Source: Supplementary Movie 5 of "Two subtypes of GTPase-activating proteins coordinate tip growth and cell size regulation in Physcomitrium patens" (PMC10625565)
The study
The authors tag ROP GTPases and the proteins that activate (RopGEF) or inactivate (RopGAP, REN) them, and examine where they sit and what they do in the tip-growing filaments (protonemata) of living moss.

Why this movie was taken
It follows two proteins together around the time a side branch is being prepared. Both are tagged at their endogenous genes: PpROP4 with an internal mNeonGreen (ROP4-mNG, green) and PpRopGEF4 with a C-terminal mCherry (RopGEF4-mCherry, magenta). No mutation or drug treatment is mentioned. Three stacked panels show the same field: ROP4-mNG at the top, RopGEF4-mCherry in the middle, merge at the bottom. The cell on the left is a pre-branching subapical cell; the cell on the right is the tip cell, of which the basal part is seen. White arrows point to the basal membrane region of the tip cell. Spinning-disk confocal, one frame every 2 min, printed clock 0 to 20 min. Scale bar 10 µm.

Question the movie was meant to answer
How are PpROP4 and PpRopGEF4 distributed along the membranes of the two neighbouring cells, and does either distribution change over time, including at the arrowed region?

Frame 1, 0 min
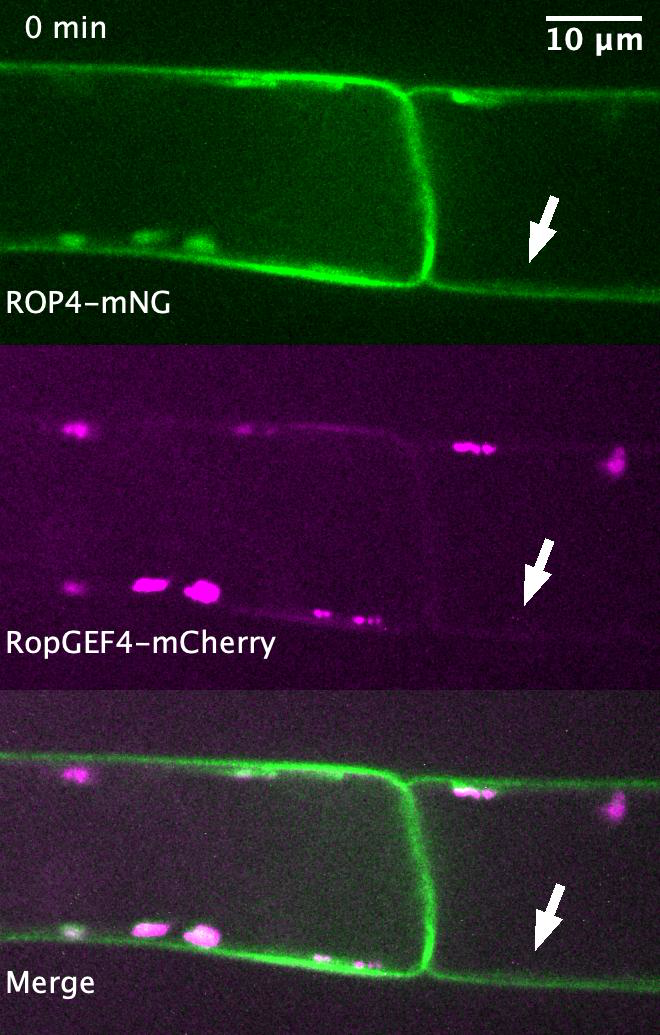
Moss protonemata are single-file filaments in which the tip cell elongates and divides, and a subapical cell can later establish a new growth site near its apical end and form a side branch. ROP GTPases mark and organise such sites. RopGEFs load them with GTP, while GAPs and REN promote the inactive state. A membrane domain lasts while recruitment and retention locally outpace loss, but activity and membrane occupancy are not the same: in moss lacking RopGAPs and REN, where active ROP should rise, less ROP4 sits at the membrane [PMC10813580]. ROP4-mNG therefore reports where the GTPase is, not whether it is active; RopGEF4-mCherry shows where one potential activator sits. Filming both asks whether they share domains, and whether these shift as a branch is prepared.

The subapical cell is already polarised, though no bulge has formed. ROP4 is concentrated at its apical end, along both flanks and the cross wall, and fades toward its base. The cross wall holds the membranes of both cells too close together to separate, so part of its signal could belong to the tip cell. RopGEF4 is much fainter, lining the same apical flanks, with only a trace at the cross wall. The bright bodies beneath the membrane are probably autofluorescent chloroplasts, not RopGEF4 clusters. The tip cell's basal membrane carries weaker, fairly even ROP4, and neither protein is clearly enriched at the arrow.

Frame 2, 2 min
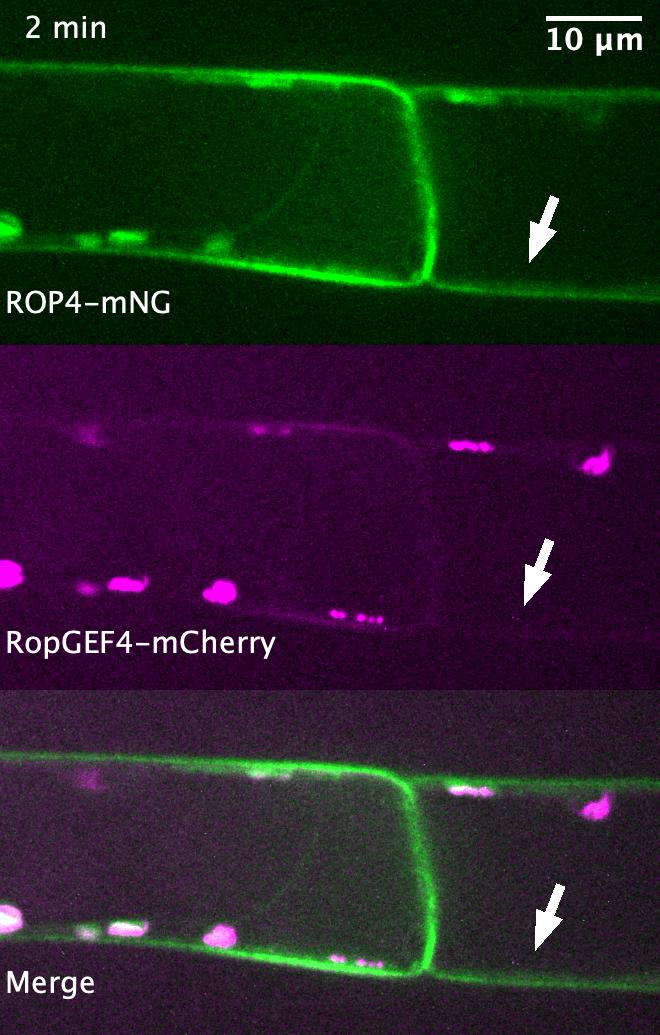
The subapical cell holds its polarity domain in place while the cytoplasm beneath it keeps moving. ROP4 still peaks along the apical flanks and cross wall, and faint RopGEF4 still lines the same flanks, with no bulge. The probable chloroplasts, meanwhile, have shifted by about 2 µm, some toward the cell's apex and others toward its base. The membrane pattern therefore does not follow the organelles beneath it. Their movement, and the signal several give in both channels, fits plastid autofluorescence, although the smallest bodies show mainly in the mCherry channel and remain less certain.

A thin ROP4-channel line curving through the subapical cell's interior, barely traceable at the start, is now clearer. The haze on its cross-wall side is brighter than on its basal side, so it could be a cytoplasmic strand or sheet crossing the vacuole, or the vacuole's edge; it need not mean ROP4 is being delivered to the membrane.

At the arrow, the tip cell's basal membrane keeps weak, even ROP4 and no distinct RopGEF4, so no new domain has formed there.

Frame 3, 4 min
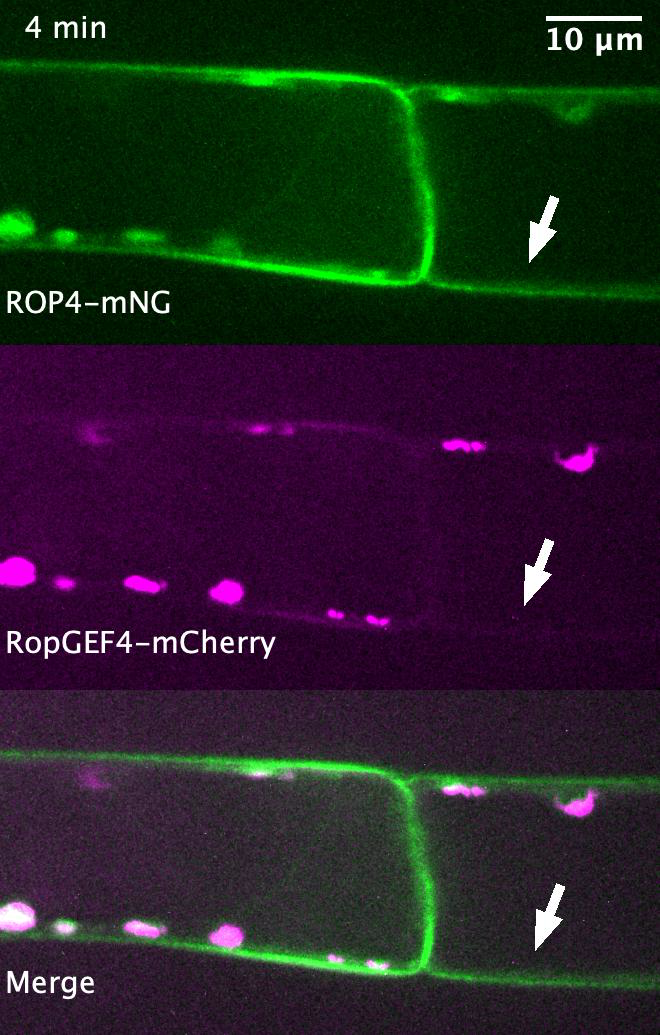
The subapical cell keeps its ROP4 domain anchored for another two minutes. ROP4 still peaks along the apical flanks and cross wall, and faint RopGEF4 still follows the flanks, with no bulge. A steady pattern need not mean still molecules: ROP4 could be exchanging continuously while recruitment balances loss, which these frames cannot test.

Organelles along the same flank again move independently, some toward the cell's apex and one about 2 µm toward its base. One of the smallest bodies near the cross wall now shows in the ROP4 channel too, which modestly favours autofluorescence over RopGEF4 clusters. In the tip cell, a probable chloroplast slides about 2 µm toward the cross wall, now rimmed by faint ROP4-channel signal. That rim is probably thin cytoplasm pushed into the vacuole around the plastid, not a new membrane domain.

At the arrow, the tip cell's membrane remains weak in ROP4 and without distinct RopGEF4.

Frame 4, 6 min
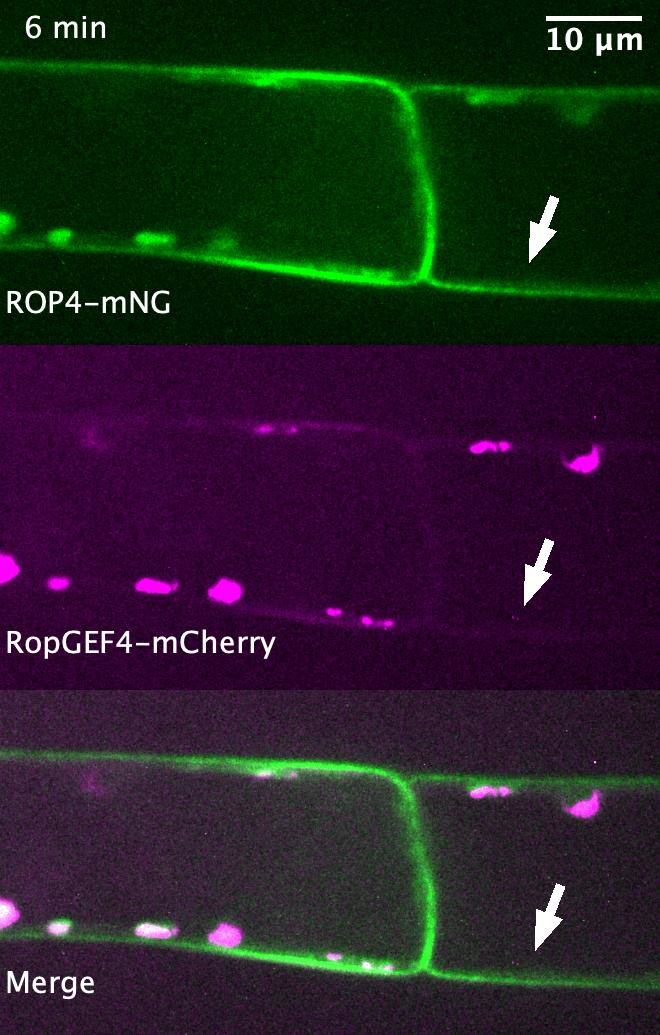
The tip cell's basal membrane begins to gain ROP4, next to the cross wall. Over the first 6 µm or so of the arrowed flank the signal is now over half again its starting level and declines toward the arrow, while the opposite flank is unchanged. This probably marks the start of local recruitment at the corner between flank and cross wall, although a single interval could still be a fluctuation. RopGEF4 is at most a trace along this stretch, too close to background to call.

The subapical cell keeps its polarity domain where it was. ROP4 still peaks along the apical flanks and cross wall, RopGEF4 remains faint along the same flanks, and no bulge has formed. Six minutes of stability suggests that any turnover of the two proteins is balanced, although these frames cannot show how active ROP4 is.

Traffic beneath the membrane continues in both cells. The tip cell's probable chloroplast nearest the cross wall moves almost 3 µm away from it, while its neighbour shifts less than 1 µm, so the organelles are not being carried together. In other work, light-driven moss chloroplast movement uses both microtubules and actin [PMC4911103], and either could be at work here. The rim around the second plastid has softened into a diffuse patch, and the line inside the subapical cell is much fainter. Both fit shifting cytoplasm better than lasting membrane domains.

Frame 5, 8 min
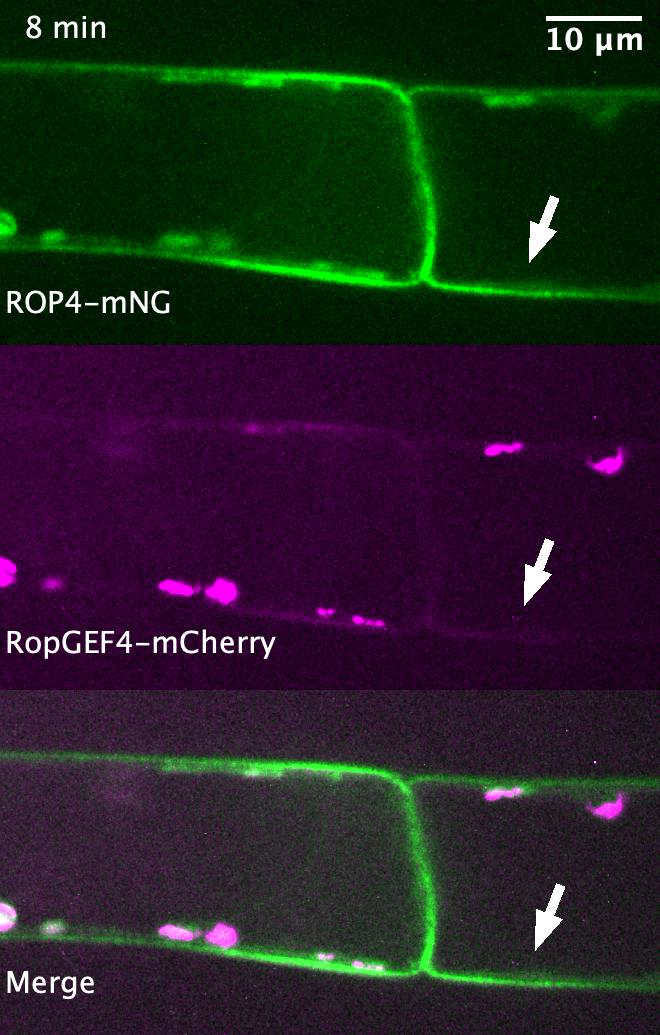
The tip cell is now building a ROP4 domain on one flank of its basal end. ROP4 is brightest next to the cross wall and fades gradually to just past the arrow, and a thin RopGEF4 line has become discernible along the same stretch, also strongest near the cross wall. The domain thus extends the small gain seen at 6 min, growing out of the corner between flank and cross wall. The tip cell's opposite flank stays weak in ROP4, which argues against general brightening, although a local focus shift remains possible.

RopGEF4 may be recruiting or retaining ROP4 here: in Arabidopsis root hairs a RopGEF polarises first and recruits ROP [PMC11194304]. In this tip cell the two rise nearly together, which does not show which came first, or that this ROP4 is active.

The subapical cell keeps its own domain, with no bulge and no obvious loss of ROP4, so the tip cell's gain is not a visible trade-off. Both tip-cell plastids move away from the cross wall, by about 1.5 and 2.5 µm, along the opposite flank, so they do not explain the new signal.

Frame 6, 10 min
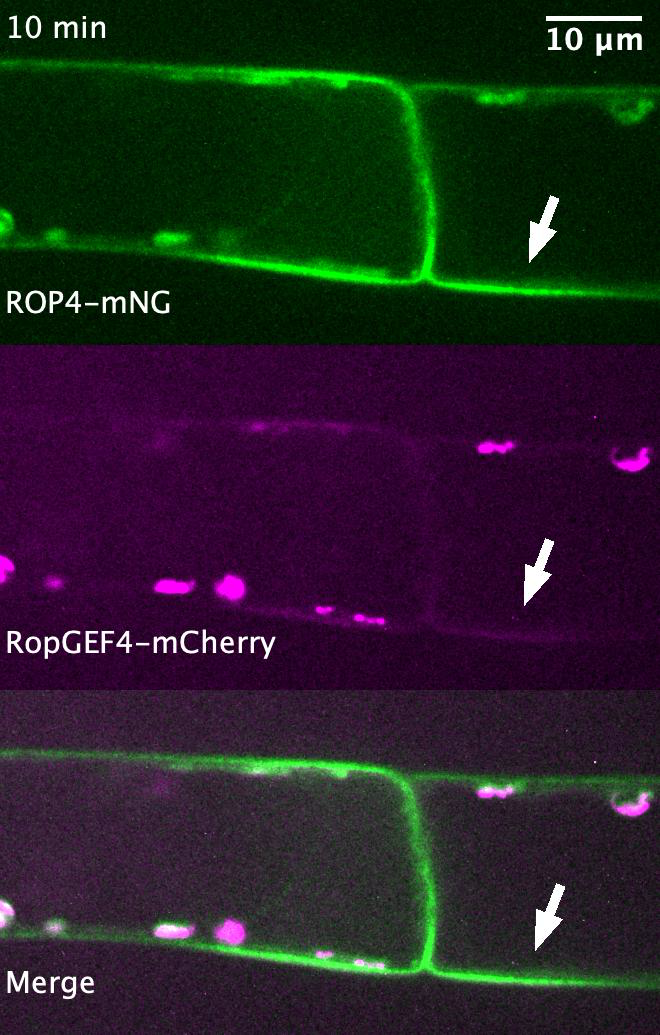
The tip cell is strengthening and lengthening the ROP4 domain at its base. ROP4 along the arrowed flank is brighter and its weaker margin has advanced about 3 µm toward the tip, so the band now runs from the cross wall to several micrometres past the arrow before fading. The RopGEF4 line has roughly doubled and is fairly even from the cross wall to just beyond the arrow. A slight mCherry gain at the adjoining corner of the cross wall hints that the domain may wrap around the tip cell's base, but it is near background and cannot be assigned to one cell. Persistence and growth, while the opposite flank stays weak, make a passing focus shift less likely.

Matching gains in both proteins fit mutual reinforcement between GEF and ROP, though shared recruitment to this membrane would look the same. Moss side branches usually emerge near a cell's apical end, so this basal site need not be a future branch.

The subapical cell's domain is steady, without a bulge. The tip cell's two plastids move apart, the farther one by about 2.5 µm toward the tip with a ROP4-channel rim around it, which supports a plastid-associated cytoplasmic signal rather than a membrane domain.

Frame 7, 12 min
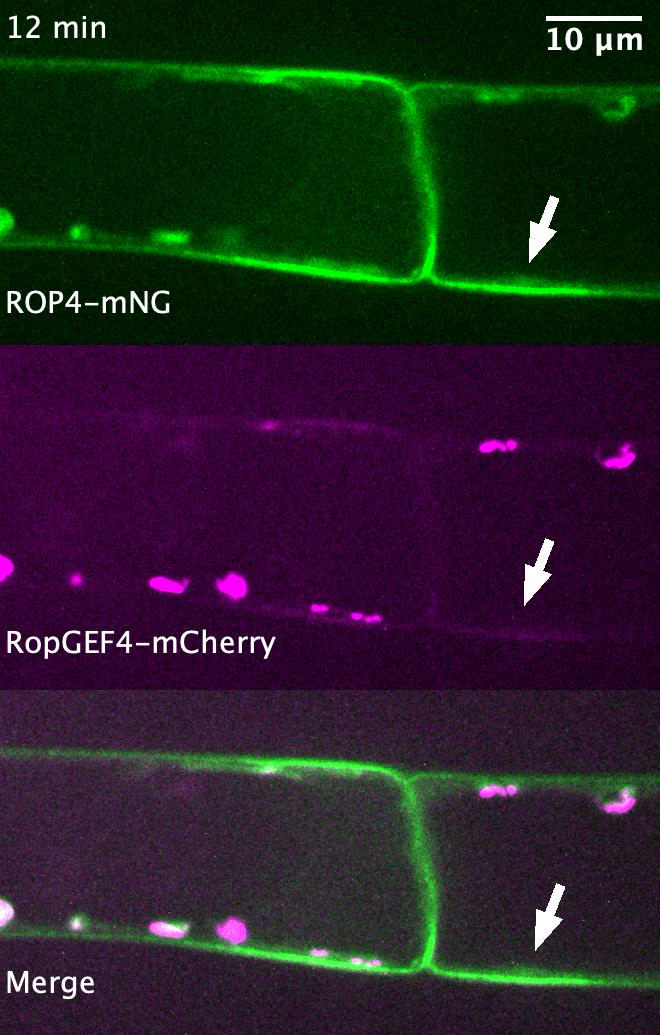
The tip cell's basal domain spreads farther along its flank toward the tip and is the strongest seen so far. ROP4 now forms a broad, nearly even band from a few micrometres off the cross wall to about 15 µm from it, roughly 5 µm beyond the arrow, and its far side has gained most. Next to the cross wall ROP4 is still high but has begun to thin. RopGEF4, no brighter overall, has likewise gained beyond the arrow and slipped slightly beside the cross wall, so the two proteins behave as one domain. New recruitment at the leading side with early loss behind would produce this, as could lateral movement in the membrane. The opposite flank is unchanged, and no plastid lies alongside.

A faint ROP4-channel haze just inside the membrane at the arrow is probably cytoplasm.

The subapical cell keeps its ROP4 domain without a bulge. The tip cell's farther plastid reverses, moving 1–1.5 µm back toward the cross wall while the domain extends the other way, so the two are not being carried together.

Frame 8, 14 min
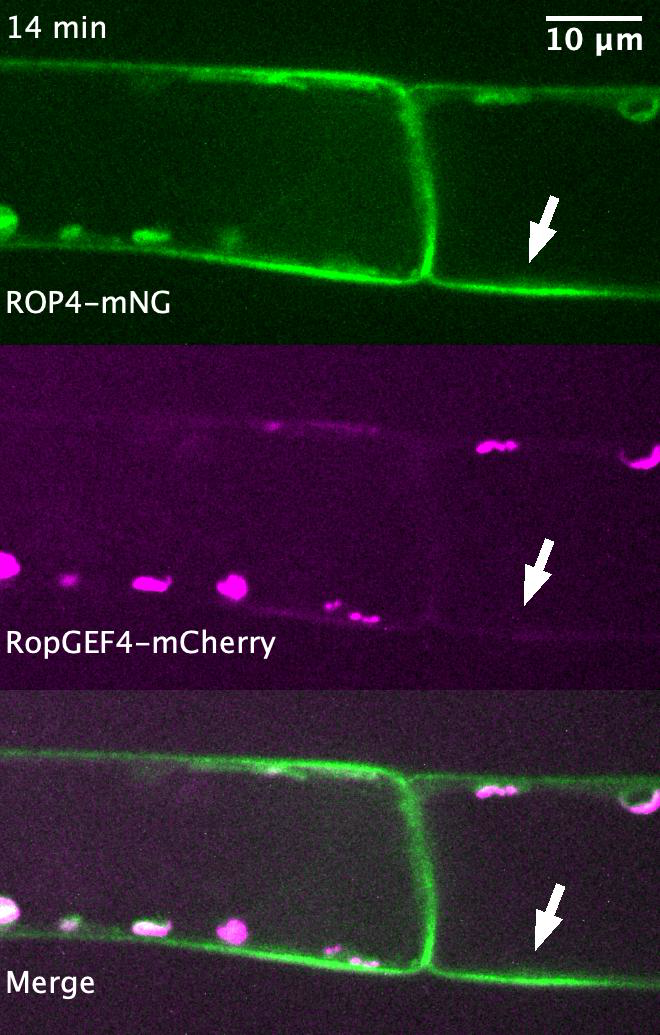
The tip cell's ROP4 domain has stopped advancing and is being lost from the cross-wall side. ROP4 is clearly thinner between the cross wall and the arrow, while the stretch from the arrow to about 5 µm beyond stays bright; the margin nearer the tip has not moved on. Its centre therefore shifts toward the tip through loss behind, not travel of the whole patch. The end that formed first is also the first to go, as expected if each stretch of membrane holds ROP4 for a limited time.

RopGEF4 has dropped further than ROP4: its line is largely gone beside the cross wall and now becomes discernible only around the arrow, trailing faintly toward the tip. Relative to 12 min it has lost over half of its gain, against about a fifth for ROP4, so ROP4 may outlast this activator at the membrane. The subapical cell's RopGEF4 has not dimmed comparably, so bleaching does not explain the drop, though the signal is weak.

The subapical cell's domain remains anchored without a bulge, so the change is specific to the tip cell. The tip cell's farther plastid, on the opposite flank, now moves about 2.5 µm toward the tip while its neighbour barely moves.

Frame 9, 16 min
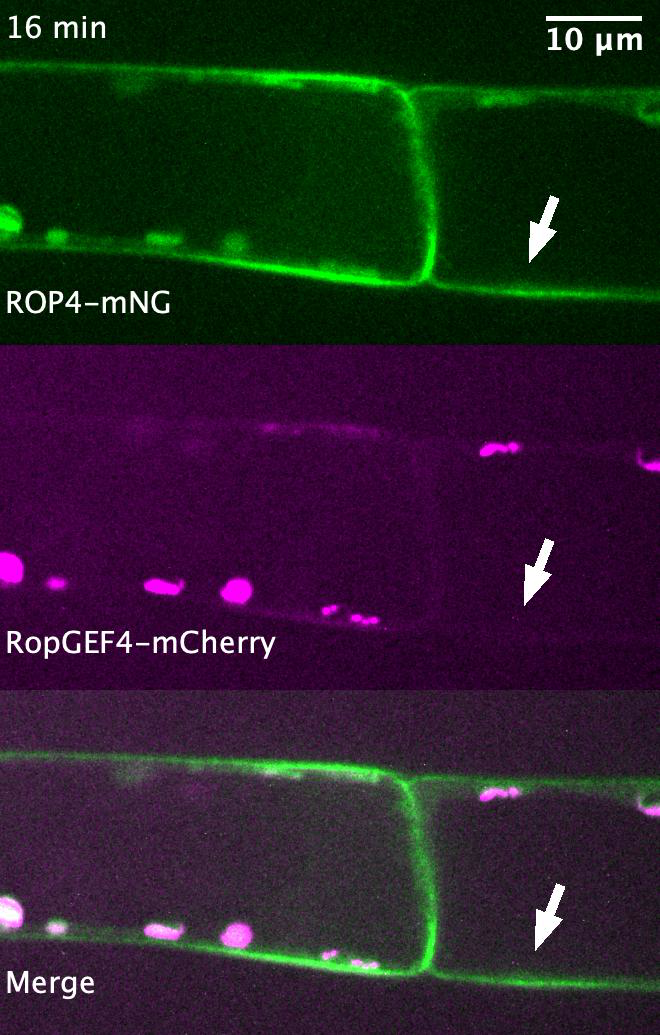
The tip cell's basal domain is now dismantling along its whole length. ROP4 beside the cross wall is back to its starting level, and around and beyond the arrow it is thinner and dimmer than at 14 min, with under a third of the peak gain left, though still stronger than on the opposite flank. What remains does not advance. The RopGEF4 line has almost disappeared from this stretch.

RopGEF4 fading first, with ROP4 following, fits a domain that needs its activator to persist. How ROP4 then leaves is open: inactivation by GAP or REN may end its clustering, but GDIs could also extract active ROP, since moss without RopGAPs and REN has less ROP4 at the membrane [PMC10813580]. The order appears in two successive frames, but rests on a weak RopGEF4 signal. The subapical cell's RopGEF4 still lines its flanks, so bleaching is unlikely to explain the loss, and an unchanged opposite flank argues against a focus change.

The subapical cell keeps its ROP4 domain without a bulge. The very faint mCherry trace along the cross wall, present from the start, cannot be assigned to either cell.

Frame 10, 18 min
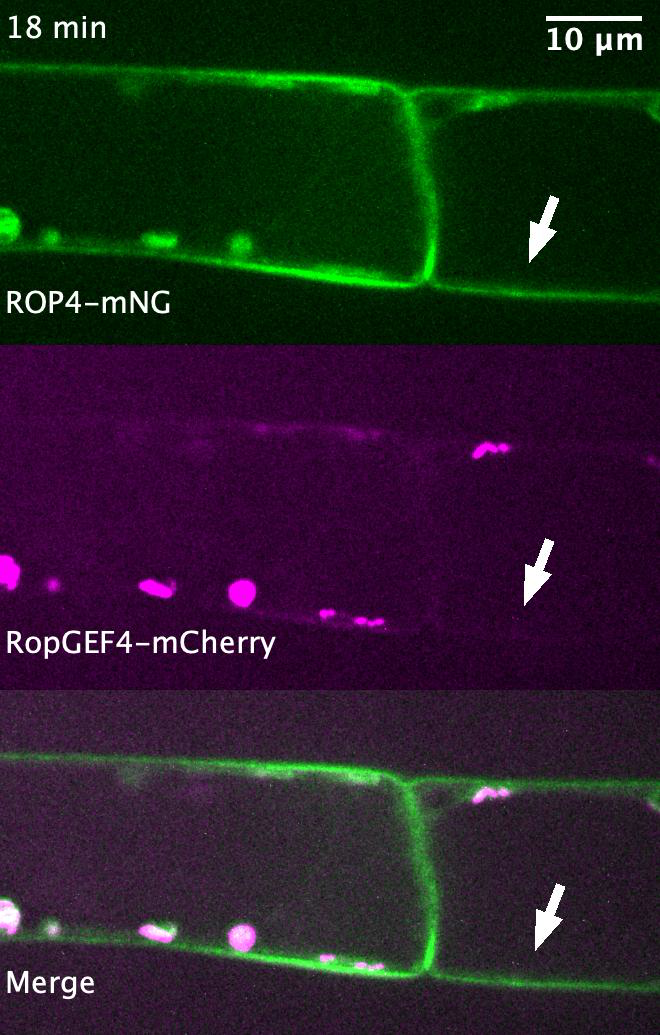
The tip cell has largely lost its basal ROP4 domain. ROP4 on the arrowed flank has thinned again to a weak line, with only a slight excess around and just beyond the arrow, and the two flanks now look nearly alike. RopGEF4 is no longer distinct there. ROP4 fading in place, without reappearing farther along the visible flank, favours disassembly over continued travel. Removal from the membrane probably now exceeds recruitment, making this a transient domain that lasted roughly ten minutes. The opposite flank has neither brightened nor dimmed, so a change of focus is unlikely to account for the loss.

The subapical cell keeps its apical ROP4 domain and faint flank RopGEF4, still without a bulge. Persistence where RopGEF4 remains, and loss where it faded, fits GEF-supported maintenance but does not prove it.

The tip cell's nearer plastid moves about 1 µm toward the cross wall, and the faint ROP4-channel strands between them are probably cytoplasm bordering the vacuole.

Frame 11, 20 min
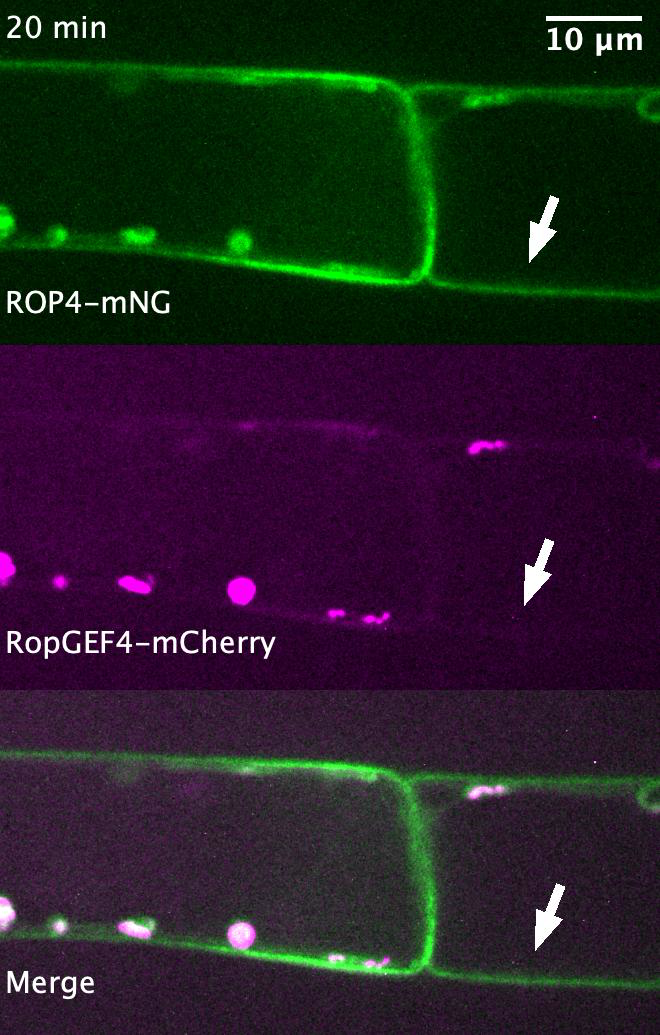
The tip cell has returned to roughly its starting state. ROP4 on the arrowed flank is a thin, even line much like the opposite flank, RopGEF4 is not distinct there, and neither reappears farther along. A second frame at this low level makes a momentary focus change a weaker explanation, so the domain probably disassembled, with removal from the membrane outrunning recruitment. It produced no outgrowth in view.

The subapical cell still holds ROP4 along its apical flanks and cross wall, with faint RopGEF4 on the flanks and no bulge. Its ROP4 is only about a tenth dimmer than at the start, probably bleaching. Over these 20 minutes, neighbouring cells therefore show one stable domain and one transient one, with the two proteins sharing membrane regions in both. That fits RopGEF4 helping to maintain ROP4, but cannot establish cause without perturbing it.

One subapical plastid moves about 2 µm toward the cell's base while the round one beside it stays put, and its ROP4-channel patch travels with it, so that signal belongs to the plastid or its surrounding cytoplasm.

